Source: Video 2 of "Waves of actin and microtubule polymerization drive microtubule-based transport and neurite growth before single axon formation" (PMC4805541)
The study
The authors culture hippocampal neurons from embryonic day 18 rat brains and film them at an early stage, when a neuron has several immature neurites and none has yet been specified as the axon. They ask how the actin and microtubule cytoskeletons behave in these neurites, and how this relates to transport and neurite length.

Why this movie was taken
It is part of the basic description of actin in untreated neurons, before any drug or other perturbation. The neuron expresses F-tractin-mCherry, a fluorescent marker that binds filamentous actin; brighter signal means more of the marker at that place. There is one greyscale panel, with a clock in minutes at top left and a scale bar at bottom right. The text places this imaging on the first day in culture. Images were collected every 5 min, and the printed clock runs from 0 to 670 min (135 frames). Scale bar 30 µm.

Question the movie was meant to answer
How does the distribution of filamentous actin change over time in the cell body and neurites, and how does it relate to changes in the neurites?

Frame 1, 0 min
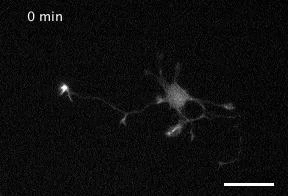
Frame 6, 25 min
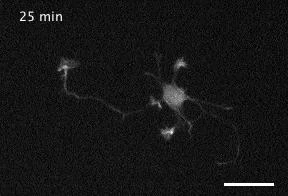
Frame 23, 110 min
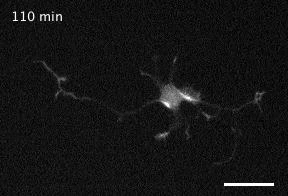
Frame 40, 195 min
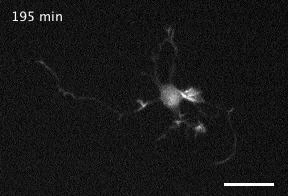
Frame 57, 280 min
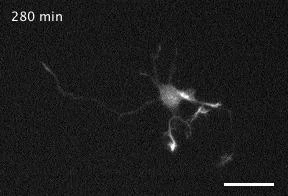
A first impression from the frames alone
The 'branch point' may be a place where two separate processes zip together and come apart. Seen: at 0-25 min two strands leave this side separately, and the curving process seems to continue the lower one. Around 315-340 min one shaft appears to carry the curving process as a branch. At 505-555 min two roughly parallel strands are visible again, and by 590 min a single shaft dominates. Inference: lateral adhesion (zippering) between sister processes may change the network's layout, so some pulse 'splits' or 'turns' could be F-actin staying in its own process or crossing at a contact. The notes treat this as a fixed branch.

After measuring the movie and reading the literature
A neuron's thin process changes its supporting branch
In one young cultured neuron, a long curved process first continues from one thin strand, then hangs from a neighbouring strand for hours, and later meets the regrown first strand again, so one apparent branch point is a junction that is remade rather than fixed; what causes the change is untested.

The first reader suspected that an apparent branch point in this neuron is really two processes meeting. For this one junction, in one cell, the pixels support a changing connection. They do not establish a zipper, and they do not show what drives the change.

At the start two strands leave the right side of the cell about 6 µm apart, both detected in 14 of 14 early frames. The upper ends in its own tip; the lower continues into the long curved process. By 95 min the curved process hangs from the upper shaft, while the lower strand is still visible and a faint link rises from it. From about 250 to 490 min the lower strand is at background, the upper and curved ones stay visible, and the looped process ends freely. At 495-505 min the lower strand regrows, with a bright fan, and meets the curved process. Two strands are then seen until about 630 min. Contrary to the first description, a single shaft does not dominate at 590 min.

The likeliest account is contact made and lost between sister processes. Zippering is a fair rival: the layout at 110-245 min is X-shaped. But the lower strand disappears instead of lying visibly alongside, and the junction slides back as well as forward.

I first thought fans made the contacts. A fan was present at 2 of 2 changes, but chance gives that about one time in five to eight, and 16 of 19 fan groups changed nothing. Nor is it shown that pulses take a new route after contact: 0 of 1 entered before and 3 of 12 after, with significance only at a stricter threshold.

Self-contact occurs elsewhere by eye. In this movie a left branch appears to touch its own shaft for one frame, two top neurites close into a loop, and two long left neurites come together. In Video 9, with a membrane marker, an arch opens and later closes as fans reach its tips. No other movie shows a process changing strand.

Fig. 1 and its two supplements show waves neurite by neurite, with no contacts, and text searches found none. Hour-long contacts between hippocampal dendritic filopodia are reported, and so is shaft zippering of olfactory axons. This is therefore a new instance of known contact behaviour. Its use is a caution: a branch in a movie like this may not be fixed. A membrane marker at 30-60 s, with a photobleaching test, would separate touching, zippering and fusion.

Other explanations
1. True shaft zippering and unzippering with both strands continuous (about 20%). For: X layout, sliding junction; a strand lying on the shaft would not be resolved. Against: free looped end near x 208 in frames 78-99, lower signal at background, regrowth with a fan.

2. Fixed branch with an unrelated dim strand or lamella edge (about 7%). For: in frames 1-3 the upper tip reaches x about 245-250 and passes over the line of the curving process, so a dim link there cannot be fully excluded. Against: 14 of 14 early frames show a separate lower strand, and averaged images show it continuing into the curving process.

3. Membrane fusion between sister processes (about 5%). For: some pulses enter the curving process after contact. Against: counts are not robust, and a fan may crawl along a process it only touches.

4. Artefact of drift, focus or display (below 3%). Against: the strands change relative to each other while the distal curving process stays put. For caution: frame mean rises from 13 to 25 in the first 10 frames, and the strands are dim.

5. Overlap without adhesion: not separable in a 2D movie; included in the doubt on the main reading.

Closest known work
Nearest opened: PMC3788765 (passages read). Cultured rat hippocampal neurons, 3-7 days: dendritic filopodia touch each other, most contacts lasting at least 1 h before detachment and retraction, some 1-24 h, at nectin/cadherin/ZO-1 sites. Same: cell type, contact that is made and lost, similar durations. Different: short filopodia on dendrites, not a long process changing its carrying strand.

PMC5478281 (passages read): olfactory axon shafts zipper and unzipper by adhesion against tension. Same: shafts join, junctions slide. Different: unbranched axons of an explant.

PMC12578326 (passages read): sister and non-sister hippocampal dendrites run parallel without intersecting. Different: no switching reported in the passages read.

PMC4169376 and PMC6605669 (abstract openings only): C. elegans sister-branch self-avoidance; here contacts can last hours.

PMC5372798 and PMC5741660 (abstract openings only): actin waves and neurite geometry or growth; no sister-neurite contact in what was seen.

Left as new: one example of a long process passing from one sister strand to another in an unpolarised neuron.

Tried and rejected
Fan timing: 2 of 2 changes had a fan, but chance is about 0.13-0.21 and 16 of 19 fan groups changed nothing. Pulse routing: 0 of 1 before contact; 3 of 12 (p 0.21) or 4 of 8 (p 0.013) after, depending on threshold; 4 of 6 or 3 of 5 in frames 100-127, when both strands joined. Zippering by signal conservation: shared segment not equal to the sum, but not decisive. Shaft width at x 216-222 rises from 4 to 6 px after the join, yet stays at 5 when two strands are visible again, so it does not measure bundling. Junction slide is not monotonic. Whole-image registration gave outliers and was dropped. Single-row ridge tracking failed in faint early frames.

